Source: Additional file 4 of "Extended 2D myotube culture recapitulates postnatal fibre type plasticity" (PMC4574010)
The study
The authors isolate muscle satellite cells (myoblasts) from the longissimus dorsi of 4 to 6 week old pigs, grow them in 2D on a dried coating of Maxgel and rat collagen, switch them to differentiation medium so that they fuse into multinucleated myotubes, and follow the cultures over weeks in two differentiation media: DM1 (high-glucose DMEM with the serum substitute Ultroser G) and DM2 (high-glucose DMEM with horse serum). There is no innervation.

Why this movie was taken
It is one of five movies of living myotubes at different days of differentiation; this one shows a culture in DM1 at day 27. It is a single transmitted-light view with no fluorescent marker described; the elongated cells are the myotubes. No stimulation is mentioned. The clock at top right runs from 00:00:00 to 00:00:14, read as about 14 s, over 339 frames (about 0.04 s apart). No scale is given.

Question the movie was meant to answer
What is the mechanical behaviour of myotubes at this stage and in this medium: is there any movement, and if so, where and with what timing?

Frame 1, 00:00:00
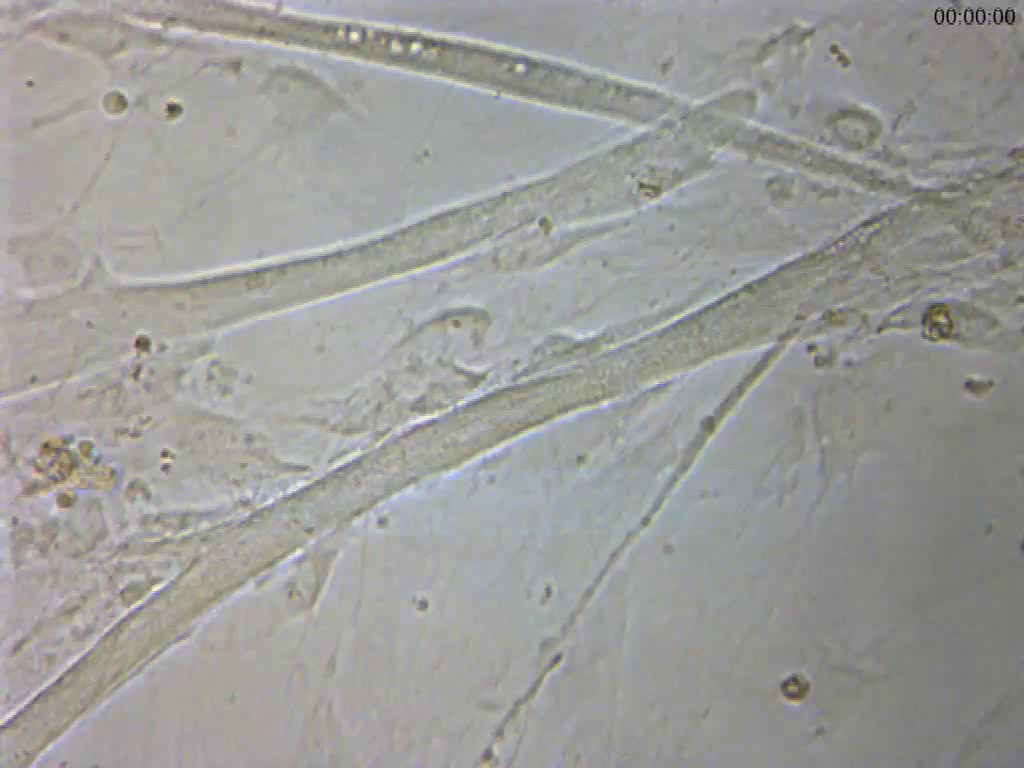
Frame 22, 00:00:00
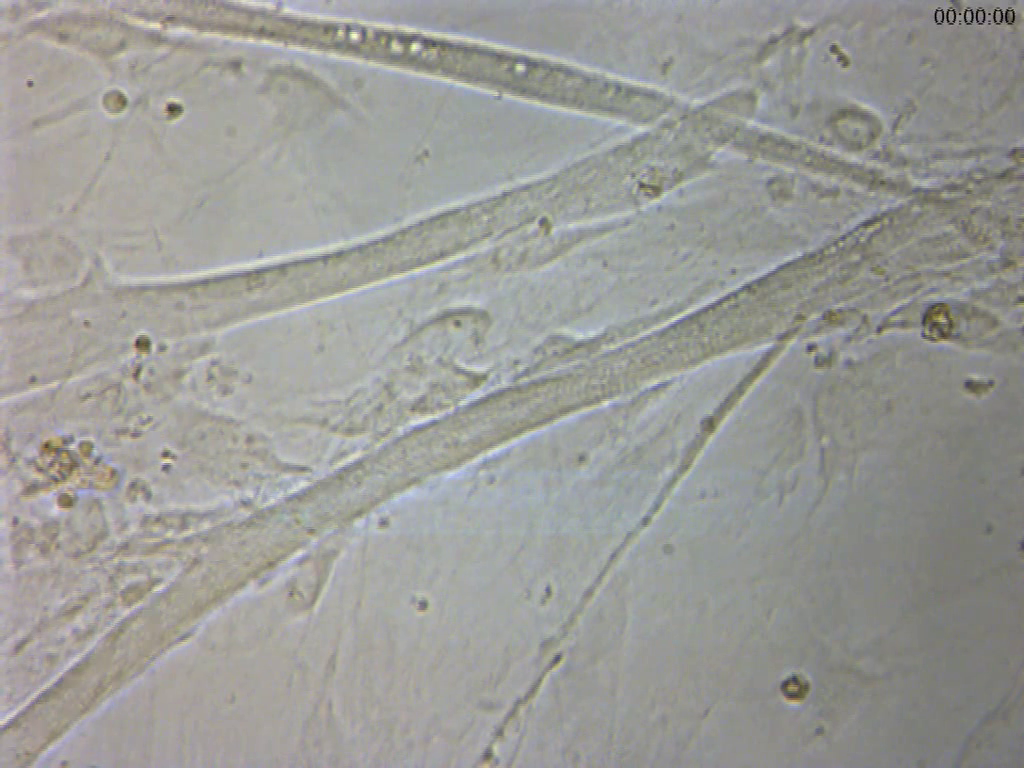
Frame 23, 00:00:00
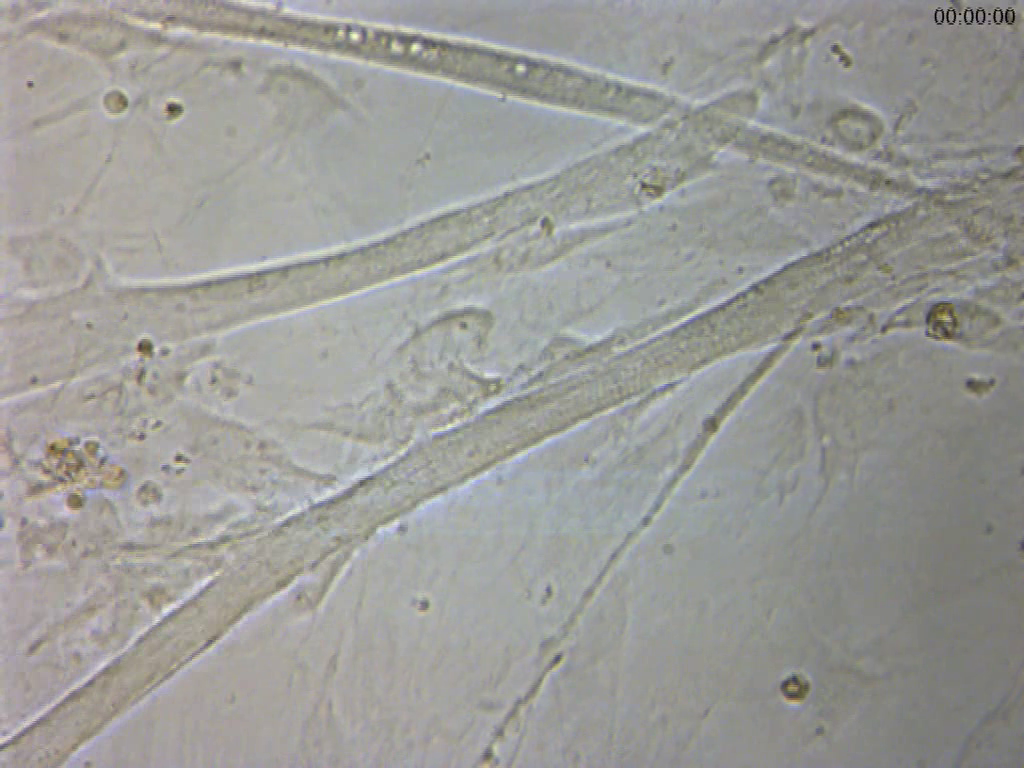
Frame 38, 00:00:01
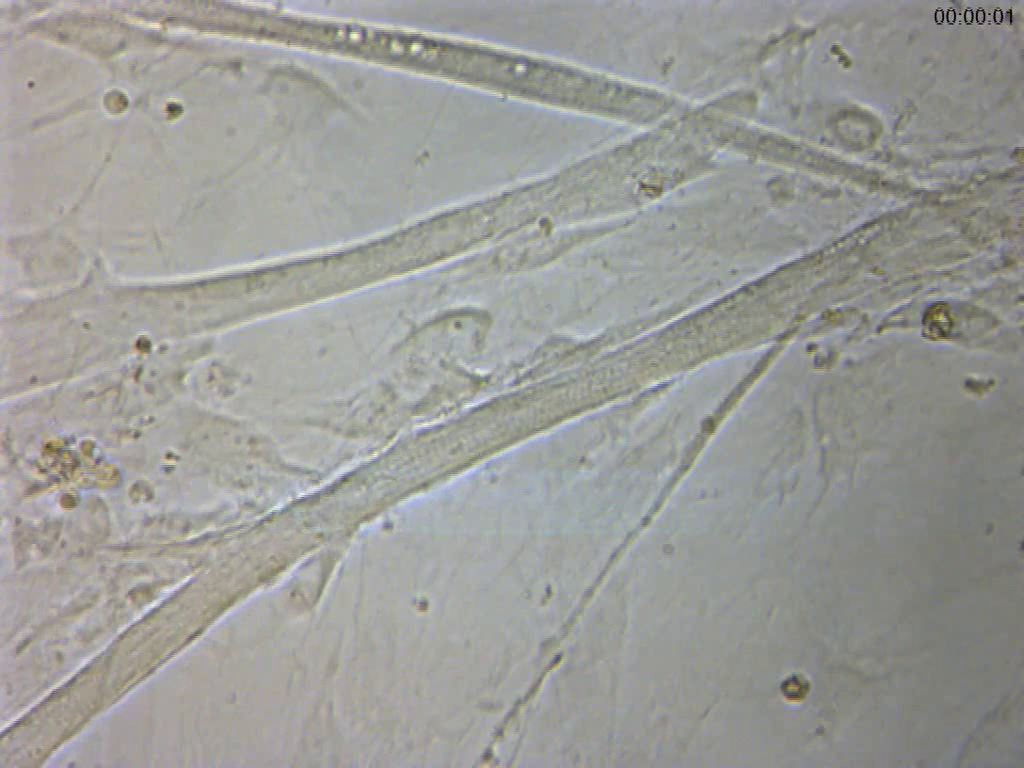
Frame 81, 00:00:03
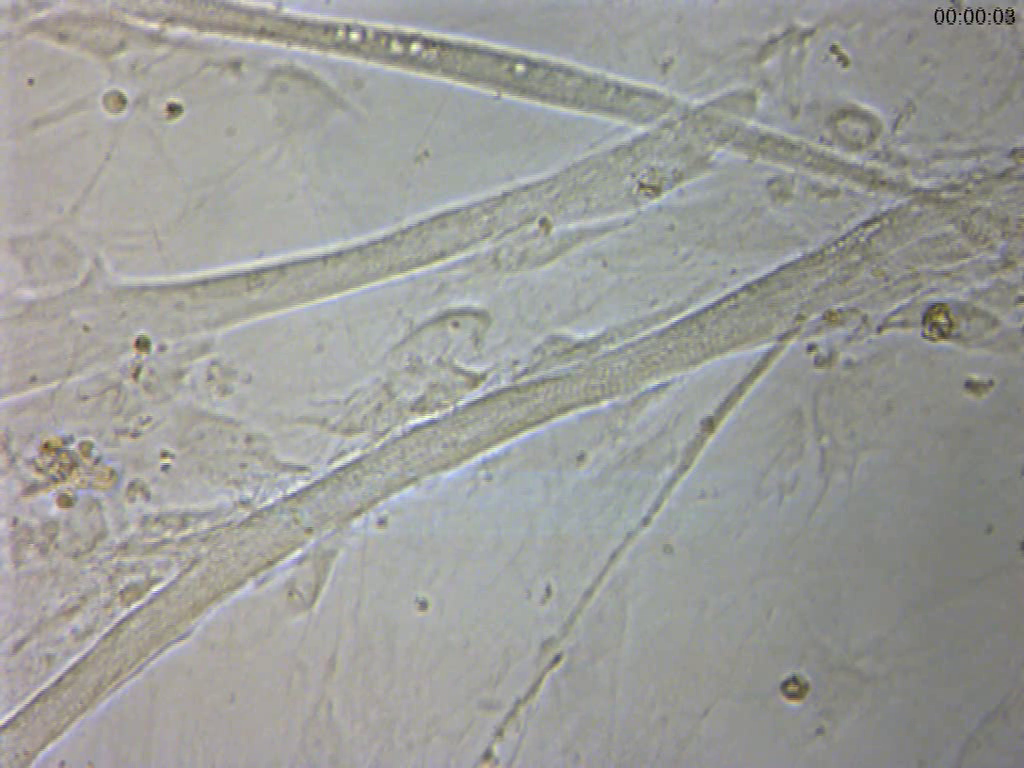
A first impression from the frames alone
The pull is fast, but a hold of about a quarter second and a slow release follow, which may be more than a single short twitch. Frames show the pull completed within about a fifth of a second at most, a hold of about 0.25 s, and half release about 0.6 s after the full pull. The notes treat each event as one activation. Inference: each could instead be a short burst of action potentials fused into a brief tetanus, or one activation prolonged by slow calcium reuptake in an immature or slow-type cell. Viscous surroundings could slow recoil too, but explain the flat hold less easily.

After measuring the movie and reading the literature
Cultured pig muscle pulls fast, lets go slowly
In all four contractions of one month-old pig muscle cell in a dish, the cell snapped tight in about a tenth of a second, stayed near its peak for roughly a quarter of a second and half-released about 0.6 second after the start; why it lets go slowly was not tested.

The cause of the slow release cannot be tested in this movie: there is no voltage, calcium or stimulation. What can be tested is the movement, and the first reader's timings hold.

One myotube contracts four times, about 3.5-4.1 s apart, while a fixed speck stays still. In 4 of 4 contractions its lower-left length swings 27 px sideways in about 0.1 s, stays above 95% of peak for 0.25-0.33 s, and half-releases 0.60 s after onset. The camera delivered only about nine images per second, so the "hold" rests on two or three images: a blunt top is seen, a flat plateau is not proven.

The contraction is long beside its siblings. Tubes at days 4, 8 and 9 have medians of 0.12-0.27 s above half-maximum, though one day 8 tube has a few longer events in a disturbed stretch, and the method was cruder. Age, medium and attachment differ, so the reason is open.

Release also depends on place. A neighbouring cell on the right half-releases at 0.41 s in 4 of 4 events, so the tube's sideways motion is not a direct readout of activation. Patches on the right of the tube even read 2-3 px past rest while the left is still displaced. I hold this as tentative: the traces jump, the best granule could not be tracked, by eye it does not clearly overshoot, and other right-hand points show little or none. Direction of measurement may explain part of the difference.

Is a burst needed? No. Paced rat myotubes take about 0.47 s from onset to half relaxation (PMC2883552). Identical size and duration in four events favour one activation each. But the faster rise here makes the top relatively long, bursts do occur in cultured rat myotubes (PMC5095645), and a fixed fast train would look the same at this frame rate. Simple recoil from the peak fits poorly, though viscosity may shape the tail. The paper's day 28 DM1 RNA, low in slow and embryonic myosin, does not favour slow myosin, but that is a culture average.

Neither of the reader's mechanisms is shown or excluded. The source paper, in the passages read, reports regular spontaneous contractions without kinetics. Slow relaxation in cultured myotubes is already known; what is left is one spontaneous pig example, with a hint of staggered release that needs faster imaging and slip-free tracking.

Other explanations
1. Short fused burst of action potentials: about 25%. For: fast rise and broad top; synchronous spontaneous bursts are recorded in cultured rat myotubes (PMC5095645). Against: same size and duration in 4/4. Ripple above about 4-5 Hz would be invisible at 9 images/s. Not excluded.
2. Slow calcium reuptake, or slow/immature myosin: ways of realising the favoured explanation, not separable here. Day 28 DM1 cultures have low MyHC slow and embryonic RNA with 2x highest (Fig. 4); this speaks against slow myosin as a culture average only, and says nothing about the calcium pump.
3. Passive viscous recoil as main cause: about 15%. Against: pure exponential misfits (rms 0.124 against 0.05). For: the long tail fits it, and viscous lag could give part of the left-right difference.
4. Geometry: about 5% as sole cause. The tube straightens, so sideways shift need not follow force. By eye some bow remains at peak; remaining bow was not measured. The second tube, shifted only about 3 px, has a similar 95% width but may be dragged. Sideways and along-frame signals also differ on the left itself (logistic midpoints 0.555 s for the tube, 0.465 s for debris), so some of the left-right difference may be direction, not place.
5. Repeated images and compression: real, blur durations by about 0.1 s, cannot create a 0.6 s release in 4/4.
6. For the tentative overshoot: edge slip of the tracker, or another cell off the right edge. Neither excluded.

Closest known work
Nearest, opened: PMC2883552, rat embryonic myotubes on cantilevers. Time to peak 236.8 ms, half-relaxation 233.6 ms, slower than neonatal or adult muscle and read as embryonic. Same: slow contraction in aneural cultured myotubes. Differs: rat, paced, force rather than displacement, similar rise and fall times. Left as new: one spontaneous pig example at day 27 with faster rise and longer release.
PMC5095645 (keyword passages): spontaneous contractions and bursts of field potentials in rat myotubes; supports the burst rival; no comparable waveform in the passages read.
PMC12166125 (keyword passages): human 2D/3D maturation; nothing matching found.
PMC10427763 (search opening only): optogenetic training and particle image velocimetry; myotubes contract faster after training. Not opened, so its kinetics were not compared.
PMC7235410 (search opening only): uneven sarcomere lengths in intact muscle.
In 7 searches no title or opening described staggered relaxation along one cultured myotube; this is a limited search.

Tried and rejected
Dense optical flow failed on 20-30 px shifts. Granule at (875,280): match fell to 0.50, so the independent check of the overshoot failed. Along-tube tracking at (480,440) and (300,540): rejected for slip; the same fault may touch the right-hand patches. Frame 245 bump in whole-frame difference: a brightness change, the tube does not move. One threshold script crashed and was rerun. Day 60 not testable. Not done: slip-free check of the overshoot, measured bow at peak, displacement tracking in the sibling movies.

